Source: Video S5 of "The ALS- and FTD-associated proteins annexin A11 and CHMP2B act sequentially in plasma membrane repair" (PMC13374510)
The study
The authors damage the plasma membrane of cultured human CAL-51 breast cancer cells, with a laser or a pore-forming toxin, and follow proteins linked to the neurodegenerative diseases FTD and ALS: CHMP2B, a subunit of the membrane-remodelling complex ESCRT-III, and the calcium-dependent, phospholipid-binding annexins.

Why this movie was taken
It is a depletion and rescue test. siRNA depletes ANXA7 and ANXA11; cells stably express CHMP2B-L-mEGFP (green) and a siRNA-resistant mCherry-tagged ANXA11 (magenta): wild type, δLCD (low-complexity domain deleted) or R235Q (ALS-associated mutation). Clips appear to be joined one after another, named by on-screen labels; the first is wild type and the last R235Q, with δLCD presumably between. A multi-photon laser ablates a single pixel at the plasma membrane at 0 s, at the site marked by an arrowhead. Frames are 5 s apart; the clock starts at -25 s, reads 320 s in the last frame, and should restart with each clip. Scale bar 5 µm.

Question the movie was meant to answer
How do CHMP2B and each form of ANXA11 behave at the damage site over time, and does this differ between the ANXA11 forms?

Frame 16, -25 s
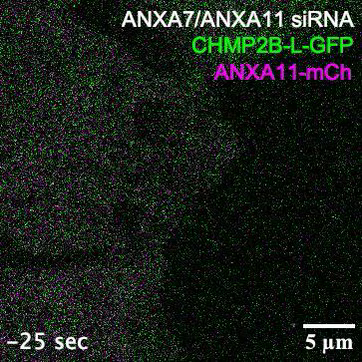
These CAL-51 cells are at rest with their plasma membrane intact. Both CHMP2B and the rescue ANXA11, presumably wild type since the label names no mutation, lie dispersed through the cytoplasm, giving a faint, grainy signal that falls away at the cell margin with no enrichment along it.

That is the expected standby state. From other work, ESCRT-III subunits wait in the cytosol as autoinhibited monomers and, once recruited, polymerise on membrane, where with VPS4 they can constrict and shed damaged patches. Annexins bind acidic phospholipids only when calcium rises, so at resting calcium ANXA11 should be largely unbound. A wound reverses this within seconds: calcium floods in, annexins coat the torn edge, and ESCRT-III typically follows over tens of seconds. ANXA11 also carries a long N-terminal low-complexity domain that can drive condensation, so it might crosslink membrane or gather repair factors as well as bind lipid.

With endogenous ANXA7 and ANXA11 depleted by siRNA, the tagged ANXA11 should be the main source of their shared function. The laser will test whether this form concentrates at the wound, and whether CHMP2B arrives, in what order and for how long. Signal this low means only strong local accumulation will be readable; weak membrane pools could be missed.

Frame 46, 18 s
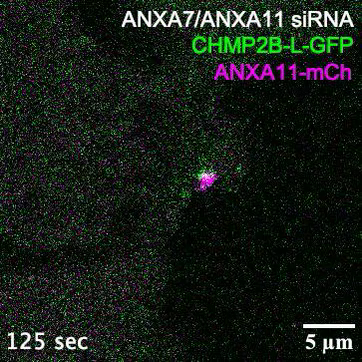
By the movie's clock, wounding at 0 s draws wild-type ANXA11 to the membrane at once, and CHMP2B follows from 20–25 s. ANXA11 first forms a diffuse patch 3–4 µm wide, at about twice its resting level, consistent with calcium-driven lipid binding; CHMP2B does not rise with it. By 5 s ANXA11 has already condensed into a spot about 1 µm long at the cell margin. CHMP2B then assembles as a patchy arc about 2 µm inward, largely separate from it.

CHMP2B is most extensive around 45–50 s, then its arms draw in or disassemble, and by 100–125 s over half of it overlaps ANXA11. Meanwhile ANXA11 keeps accumulating, so its total signal at the site rises four- to fivefold between 25 and 125 s while CHMP2B falls to less than half of its peak. At 125 s CHMP2B lies on the cell-facing side and the enlarged ANXA11 outward.

This order suggests that ANXA11 rapidly gathers torn membrane while ESCRT-III assembles around it and closes in. Beside the wound, a lobe of cell edge advances by just over 1 µm in the first 45–75 s, so the margin itself responds. The final polarity would fit an ANXA11-rich cap being pushed outward for shedding, but no release is visible, nor is resealing measured.

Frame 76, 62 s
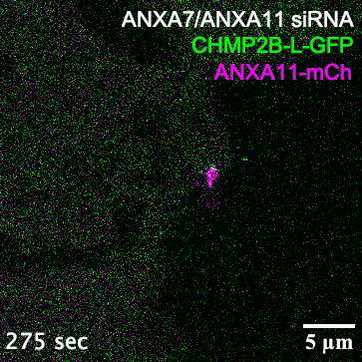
The repair site moves into a late phase: CHMP2B leaves while most wild-type ANXA11 stays. On the movie's clock, CHMP2B still caps the cell-facing side of the ANXA11 cluster at 150–175 s, is down to about a tenth of its peak by 200 s and remains as a small trace at 275 s. The cytoplasmic CHMP2B haze persists, so bleaching alone is an unlikely cause; VPS4-driven disassembly of ESCRT-III filaments is probable.

ANXA11 stops accumulating at about 135 s and then loses roughly a third of its signal by 275 s, only partly through bleaching. Its bright cluster narrows and lengthens. From about 155–175 s a fainter ANXA11-positive patch appears outside it and moves steadily outward, reaching 3–4 µm beyond the cluster's cell-facing edge by 275 s, at roughly 1 µm per 100 s. This strengthens the idea that annexin-bound damaged membrane is being extruded, and such material could keep ANXA11 bound because it stays exposed to extracellular calcium. A slowly spreading bleb or leaked, aggregated ANXA11 could look similar, and no clean detachment is visible.

The cell-edge lobe beside the wound holds its forward position until about 225 s and then begins to withdraw. Transient CHMP2B with lasting ANXA11 is the pattern of this wild-type cell to compare with the mutants.

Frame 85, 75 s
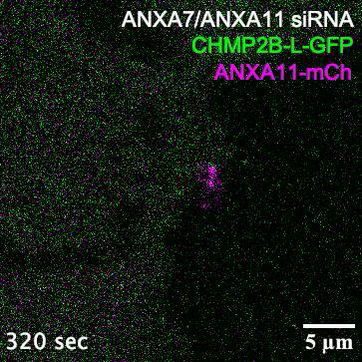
The wild-type site reaches a late state with little ESCRT-III left and ANXA11 still in place. The last CHMP2B trace on the cell-facing tip of the ANXA11 cluster persists until about 310 s and is barely above the cytoplasmic grain at 320 s, although its haze remains. This extends the earlier disassembly rather than starting a new phase.

ANXA11 stays compact and steady to 310 s, then drops by about a third at 315–320 s and looks more fragmented. That could mean the clump is starting to loosen or lose annexin as local calcium falls, but CHMP2B fades in the same two frames, so focal drift is as likely. The fainter outward material persists without clear separation, so shedding remains unproven.

The lobe of cell edge beside the wound, which had pushed forward after ablation, has now withdrawn by about 2 µm. Tiny CHMP2B-positive specks that sat at its edge are left just outside the margin, 3–4 µm from the ANXA11 cluster. They are therefore probably on thin retraction fibres or deposited fragments at the lobe's former edge; they lack clear ANXA11, and nothing shows that they were shed from the wound itself.

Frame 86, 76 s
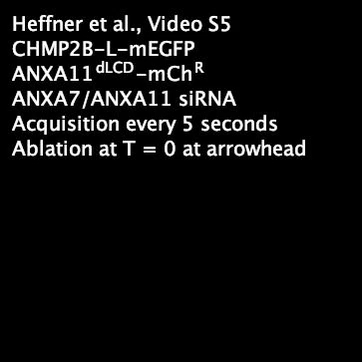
The wild-type cell's record ends here at 320 s, with ANXA11 still at the wound. A title card now introduces δLCD ANXA11, confirming the presumed clip order. No cell is visible, so nothing can yet be said about the mutant's response.

The next cells, with the same ANXA7/ANXA11 siRNA, should carry ANXA11 that keeps its calcium- and phospholipid-binding annexin core but lacks the N-terminal low-complexity domain. That separates two jobs. If the core suffices for targeting, δLCD should still reach the wound within seconds. If the domain is needed to condense ANXA11, gather membrane or bring in partners such as ALG-2, which other work links to both annexins and ESCRT recruitment, then the compact cluster or the CHMP2B arc seen by 25 s could be weak, late or missing. Normal CHMP2B would argue against that need, unless residual endogenous annexins compensate.

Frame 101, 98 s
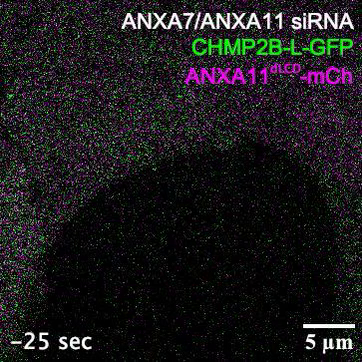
The δLCD cell starts from the same standby state as wild type. With the clock back at -25 s and the plasma membrane not yet ablated, CHMP2B and δLCD ANXA11 are both faint and dispersed through the cytoplasm. Neither shows an enriched rim or cluster along the curved margin facing the large dark area, which is probably cell-free space, since at over 25 µm wide it is large for a nucleus.

Losing the low-complexity domain therefore does not visibly drive ANXA11 onto resting membrane or into large aggregates, as expected if the annexin core still needs calcium to bind acidic phospholipids. The domain's role in condensation and partner binding cannot be judged until calcium enters.

The ANXA11 haze looks slightly stronger relative to CHMP2B on one side of the margin, perhaps because neighbouring cells express different amounts. Signal this grainy could hide weak membrane pools. The δLCD haze is about 1.4 times as strong as the wild-type haze was, so if the clips share a display scale, a weaker wound response would be hard to blame on too little protein.

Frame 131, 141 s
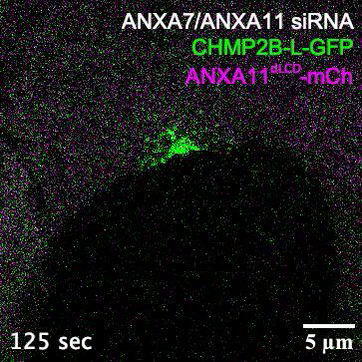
The wounded cell recruits CHMP2B, but δLCD ANXA11 does not visibly gather at the site. After ablation at 0 s, sparse CHMP2B appears by 25 s, builds through 50 s and is strongest along the margin around 75–100 s. At 125 s it remains bright, densest at the plasma membrane, with irregular arms reaching about 4 µm inward. In the first 20 s ANXA11 shows no rise at all, lacking the immediate patch and spot of wild type. A faint rise of about a quarter accompanies the CHMP2B mesh later, too small to separate from bleed-through.

The annexin core alone therefore seems insufficient for detectable accumulation here; the low-complexity domain probably helps by clustering ANXA11 or binding partners. In other work, ANXA7 lacking most of its N-terminus also fails to reach laser wounds [PMC6491720]. Low expression is an unlikely explanation, since the resting haze was no weaker than in wild type. CHMP2B arrival does not need a visible ANXA11 cluster, although in other cells ANXA11 depletion blocks CHMP4B recruitment [PMC13486606]; calcium-activated ALG-2, other annexins or residual endogenous protein might suffice here.

What differs is scale and organisation: CHMP2B covers about 15 µm² at its widest, twice the wild-type area, as a broad mesh without the outward ANXA11 cap, and it has only begun to wane. Without rapid ANXA11 condensation more membrane may stay damaged and recruit ESCRT-III, though wound size could differ.

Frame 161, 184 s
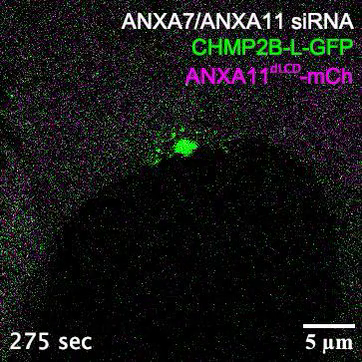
The δLCD cell keeps most of its ESCRT-III, and the assembly tightens. From 125 to about 225 s on the movie's clock, CHMP2B's inward arms thin and break into separate puncta, while the mesh at the plasma membrane rounds into a dense spot a little over 2 µm across. Total CHMP2B signal drops by about a fifth early in this interval, mostly as the arms are lost, and then levels off. The spot stays bright through 275 s, when wild type had only a trace. δLCD ANXA11 still shows no cluster there.

CHMP2B therefore compacts without a visible ANXA11 cluster, though more slowly, so ANXA11 is not strictly needed to focus ESCRT-III. The stronger difference from the wild-type cell is persistence. CHMP2B filaments may be stalled, with VPS4 disassembly not completed because damaged membrane is not gathered and pushed outward; no outward cap forms here. Alternatively, continuing calcium entry could keep recruiting subunits, or a larger wound and its larger ESCRT-III load may simply take longer to clear. Stable fluorescence cannot distinguish static filaments from constant turnover, and one cell cannot establish failed repair.

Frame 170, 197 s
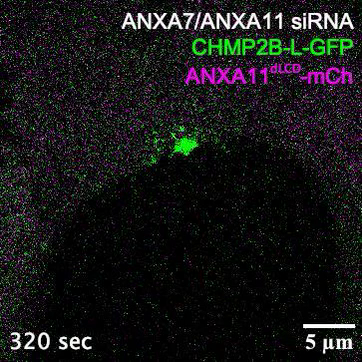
The δLCD cell ends its record with ESCRT-III still held at the wound. From 275 to 320 s the dense CHMP2B spot at the plasma membrane keeps its roughly 2 µm size, position and brightness, whereas the wild-type cell had almost no CHMP2B left at 320 s. Assembly and disassembly therefore look balanced or stalled. The brightest parts may be saturated, which could hide slow loss.

The small CHMP2B puncta within about 4 µm on the cell-facing side flicker but persist, neither dispersing nor visibly feeding into the spot. They may be leftover filaments on damaged membrane or ESCRT-III on nearby endosomes.

δLCD ANXA11 forms no cluster, and no labelled material extends beyond the margin. ANXA11 may, through its low-complexity domain, help complete a late step that lets ESCRT-III leave, but its absence need not be the cause. In the same study, a cell given this siRNA without any rescue protein compacts CHMP2B into a similar spot and loses it by about 220 s, so lingering CHMP2B is not an obligatory result of losing ANXA11. Whether this membrane has resealed is not shown.

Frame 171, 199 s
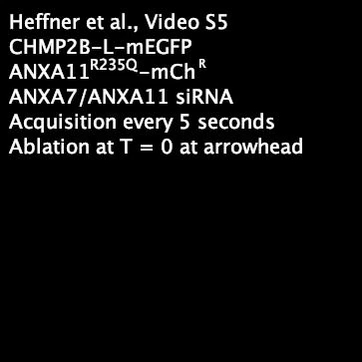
The δLCD cell's record ends at 320 s with CHMP2B still held at its wound, and a title card introduces R235Q ANXA11. No cell is visible, so nothing can yet be said about this mutant's response.

R235Q asks a different question from δLCD. It keeps the low-complexity domain but changes one conserved arginine buried in the first repeat of the annexin core, where the substitution is predicted to destabilise the fold [PMC7226064]. Other work links this ALS mutation to ANXA11 aggregation, trapping of normal ANXA11 and lost binding to calcyclin [PMC7226064]. Before wounding, the cell could therefore show clumps rather than the dispersed haze of the other two. After calcium enters, R235Q ANXA11 might fail to reach the membrane, or reach it but not reorganise normally.

If ANXA11 stays away and CHMP2B persists, the mutant would resemble δLCD, suggesting the domain alone is not enough. If ANXA11 clusters but CHMP2B still lingers, recruitment and the late step of ESCRT-III clearance would be separable.

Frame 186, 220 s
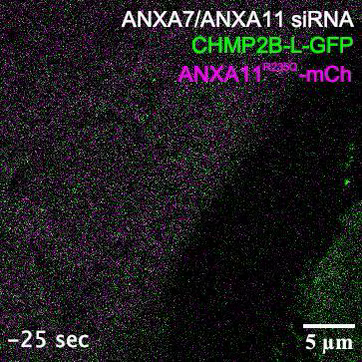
The R235Q cell starts from the same standby state as the other two. With the clock back at -25 s and the membrane not yet ablated, both CHMP2B and R235Q ANXA11 form a faint, grainy haze through the cytoplasm that fades at the margin, without an enriched rim. The large clumps I considered possible are absent in this field, so R235Q does not visibly aggregate ANXA11 or attach it to membrane at resting calcium here; small oligomers or weak clusters would be lost in the noise. Any failure after wounding would therefore be hard to blame on ANXA11 already being trapped in large aggregates.

A neighbour across the cell-free gap has more CHMP2B relative to ANXA11, so expression probably varies between cells. CHMP2B-positive specks lie in the gap near that neighbour before any wound, perhaps on thin protrusions or released fragments. This supports caution about linking the similar specks in the wild-type clip to damage.

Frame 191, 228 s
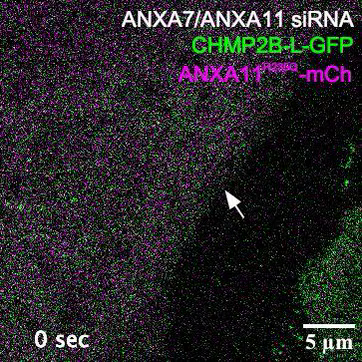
The R235Q cell stays at rest up to ablation, and at 0 s neither R235Q ANXA11 nor CHMP2B has gathered at the targeted membrane. From -25 to -5 s both proteins remain dispersed in the cytoplasm, so the mutant neither aggregates visibly nor drifts to the margin before calcium can enter. At 0 s both signals brighten by nearly 40% across the whole cell, in the unwounded neighbour and in the cell-free gap too, which points to an acquisition change rather than protein recruitment.

Wild-type ANXA11 already showed a diffuse patch at about twice its resting level at this clock time, whereas R235Q, like δLCD, shows none. That is a first hint of impaired calcium-driven targeting. It also makes laser-induced fluorescence a less likely source of the wild-type patch, since the pulse raises no such signal in either mutant. This image may only just coincide with the pulse, so the hint needs the next frames. CHMP2B's absence is expected, since it took 20–25 s to appear in the other cells. The next 25 s should show whether calcium has entered and whether R235Q is delayed or excluded.

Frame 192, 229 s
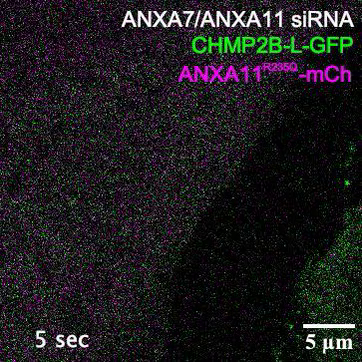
Five seconds after ablation, the R235Q cell shows no visible repair response: R235Q ANXA11 and CHMP2B are both still dispersed through the cytoplasm, with no patch or rim at the targeted margin. The brighter grain of the 0 s frame has faded across the whole cell and in the unwounded neighbour, which supports the earlier reading that it was an acquisition change and not protein movement.

In other work, calcium enters a laser wound and annexins bind within seconds, and wild-type ANXA11 had already condensed into a spot about 1 µm long by this time. The lack of R235Q ANXA11 therefore strengthens the hint of impaired or delayed targeting. It would still be hard to distinguish from a wound too small to admit much calcium, or from a weak pool lost in noise. The cell margin has not visibly blebbed or retracted, so nothing yet proves that the membrane was breached. CHMP2B is still within its normal lag, and its arrival would provide that evidence.

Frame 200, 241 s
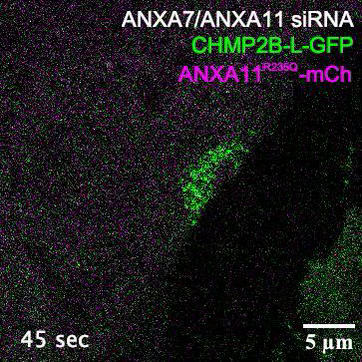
The R235Q cell now mounts an ESCRT-III response without an ANXA11 cluster. On the movie's clock, sparse CHMP2B appears near the margin at 20 s, forms a patchy arc by 25 s, and is a dense band at 45 s, 8–10 µm along the edge and about 3 µm deep, still building. This localized arrival, within the same lag as in the other cells, makes a failed or trivial wound an unlikely reason for the missing ANXA11. R235Q ANXA11 does not rise at all in the first 25 s, by which time wild type had long condensed; the slight brightening that then accompanies the CHMP2B band is too weak to tell from bleed-through.

The arc's ends reach the margin while its middle bows inward, probably outlining a damaged zone, and the gap behind it partly fills as subunits keep joining. Early assembly thus resembles δLCD: ESCRT-III recruitment, perhaps through calcium-activated ALG-2 or other annexins, does not need visible ANXA11. The band is, however, about three times the widest wild-type area. R235Q keeps the low-complexity domain, so that domain alone seems insufficient for accumulation; the mutation may impair membrane binding or folding. Whether CHMP2B later clears is the remaining test.

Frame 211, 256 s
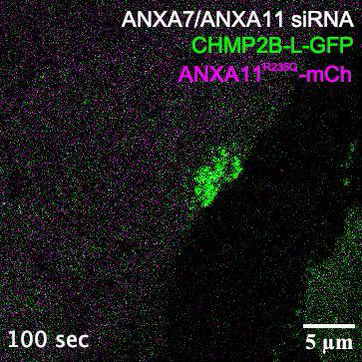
The R235Q cell's ESCRT-III response passes from building to compaction, still without an ANXA11 cluster. From 45 to about 70 s on the movie's clock, CHMP2B brightens and the hollow between its arc and the margin largely fills. By 80–100 s the arc's ends have drawn in, shortening it from roughly 8–10 to 6–8 µm. The band becomes a dense, clumpy mesh with small gaps.

After about 50 s the total CHMP2B signal rises by only about a tenth while the band grows locally brighter and its footprint shrinks. The filaments are therefore probably concentrating more than multiplying, perhaps as damaged membrane is gathered or the wound zone contracts; loss at the ends plus fresh assembly in the middle could look the same. R235Q ANXA11 shows at most a faint brightening over the CHMP2B mesh, too weak to tell from bleed-through, so this early compaction does not require its strong enrichment, as δLCD suggested.

Wild-type CHMP2B had passed its greatest extent and mostly overlapped ANXA11 by 100 s. Here no outward ANXA11 cap forms. CHMP2B has not begun to clear, but it is too early to call that persistence.

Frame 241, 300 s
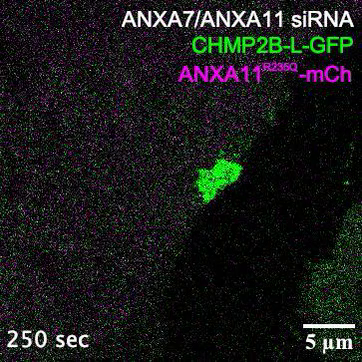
The R235Q cell now shows the persistent ESCRT-III pattern: CHMP2B concentrates at the wound instead of clearing. From 100 to about 200 s on the movie's clock, the gaps in its mesh fill and the loose clumps on the cell-facing side thin out, leaving a dense, two-lobed plaque 5–6 µm long against the plasma membrane. It then changes little through 250 s. Wild-type CHMP2B was already down to a tenth of its peak by about 200 s.

R235Q ANXA11 forms no cluster, and no outward cap appears. The mutant therefore resembles δLCD, suggesting that an intact low-complexity domain and a normal annexin core are both needed for ANXA11 to accumulate. Whether that also explains the lingering CHMP2B is less certain. Ungathered damaged membrane might keep the filaments from completing scission and VPS4 disassembly, continued calcium entry could keep recruiting subunits, or the larger assembly may simply clear more slowly. In the same study, a cell depleted of ANXA7 and ANXA11 without rescue loses its CHMP2B by about 220 s, and a cell with wild-type ANXA11 and no depletion still holds CHMP2B clumps at 370 s, so duration varies between cells for other reasons too.

The plaque has not rounded into a spot as in δLCD, perhaps because this wound is larger. Near-saturated signal could hide turnover or slow loss, and resealing is not shown.

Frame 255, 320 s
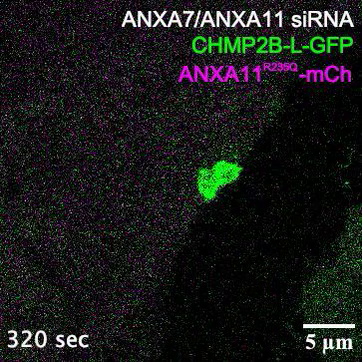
The R235Q cell ends its record with ESCRT-III still held at the wound. From 250 to 320 s on the movie's clock, the two-lobed CHMP2B plaque keeps its place against the plasma membrane, its length of about 5 µm and its brightness, while small puncta on its cell-facing side only flicker. Assembly and removal are therefore balanced or stalled, though near-saturated signal could hide slow loss. R235Q ANXA11 forms no cluster, and no labelled cap appears outside the margin.

Across the three cells, CHMP2B arrives on a similar schedule, but only wild-type ANXA11 accumulates, and only there does CHMP2B nearly clear by 320 s. The mutant cells also built two to three times the wild-type area of CHMP2B. Visible ANXA11 thus looks dispensable for recruiting CHMP2B here. It may act early, condensing torn membrane within seconds so that less stays damaged and recruits ESCRT-III, or later, in finishing ESCRT-III's work. The clearance difference alone cannot decide, because other cells in this study clear CHMP2B without ANXA11 or retain it with ANXA11. With one cell per form, differences in wound size or expression remain possible, and resealing was not measured.

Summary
A plasma membrane wound lets calcium in. In other work, annexins then bind the torn membrane and ESCRT-III polymerises there, constricting or shedding damage before VPS4 disassembles it. Before ablation (-25 to -5 s by each clip's clock), all three cells hold CHMP2B and ANXA11 dispersed in the cytoplasm.

After ablation, wild-type ANXA11 gathers at once and condenses into a spot about 1 µm long by 5 s. CHMP2B assembles just inward from 20–25 s, peaks near 50 s over about 7 µm², mostly overlaps ANXA11 by 100–125 s, falls to a tenth by 200 s and is barely detectable at 320 s. ANXA11 keeps growing to about 135 s, then declines partly while faint material moves outward.

With δLCD or R235Q, CHMP2B still arrives by 20–25 s, but ANXA11 never forms a visible cluster. CHMP2B covers two to three times the wild-type area (about 15 and 21 µm²), compacts, and persists to 320 s as a 2 µm spot with δLCD and a 5 µm plaque with R235Q. Visible ANXA11 therefore seems dispensable for starting CHMP2B assembly here. It may limit how much membrane needs ESCRT-III, or help ESCRT-III finish; larger wounds would look similar.

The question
The movie answers partly. The forms clearly differ in ANXA11 recruitment: wild type concentrates at the wound (0–320 s), whereas δLCD and R235Q show no rise in the first 20 s and later at most a faint one that cannot be told from bleed-through. The 5 s frames show this best. CHMP2B arrives on the same schedule in all three, but is more extensive (45–100 s) and longer-lasting (200–320 s) in both mutants.

Whether ANXA11 loss causes that persistence is uncertain. In the study's other movies, a cell with the same siRNA and no rescue compacts CHMP2B into a spot and clears it by about 220 s, while an undepleted cell with wild-type ANXA11 keeps CHMP2B clumps at 370 s. Other groups find that CHMP4B recruitment needs ANXA11 [PMC13486606] or ANXA7 [PMC6491720], so residual protein or a different ESCRT-III route may operate here. One cell per form cannot exclude differences in wound size; low mutant expression is unlikely, as their resting haze is no weaker. This movie has no depletion-only control and does not measure resealing, so persistence does not prove failed repair.

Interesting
1. CHMP2B first forms an arc inward from the wound, separate from ANXA11 in wild type and around a partly empty zone in R235Q. ESCRT-III may assemble at the border of damaged membrane, so a larger damaged zone would give a larger arc. I am fairly sure of the geometry, less of its meaning. Membrane dye and a calcium reporter, with graded laser doses, would test it.

2. In both mutants CHMP2B compacts without an ANXA11 cluster, and in R235Q its total changes little from 50 to 100 s while it grows denser over a smaller area. Another force, perhaps actomyosin or ESCRT-III itself, may contract the site. The compaction is clear, the cause a guess. Actin imaging, myosin inhibition and photobleaching of the late plaque would separate contraction, turnover and stalled filaments.

3. Wild-type ANXA11 outlasts CHMP2B, with a fainter patch moving to 3–4 µm beyond the cluster's cell-facing edge by 275 s. This could be damaged membrane being extruded, a bleb or leaked aggregate; my confidence in shedding is low. Membrane dye, extracellular calcium chelation after repair and vesicle collection could distinguish these.

4. Beside the wild-type wound, a lobe of cell edge advances just over 1 µm after ablation and withdraws about 2 µm after 225 s, leaving CHMP2B specks outside. The movement is clear; whether it is a repair response or ordinary motility is not. Comparing margins in unwounded cells would tell.

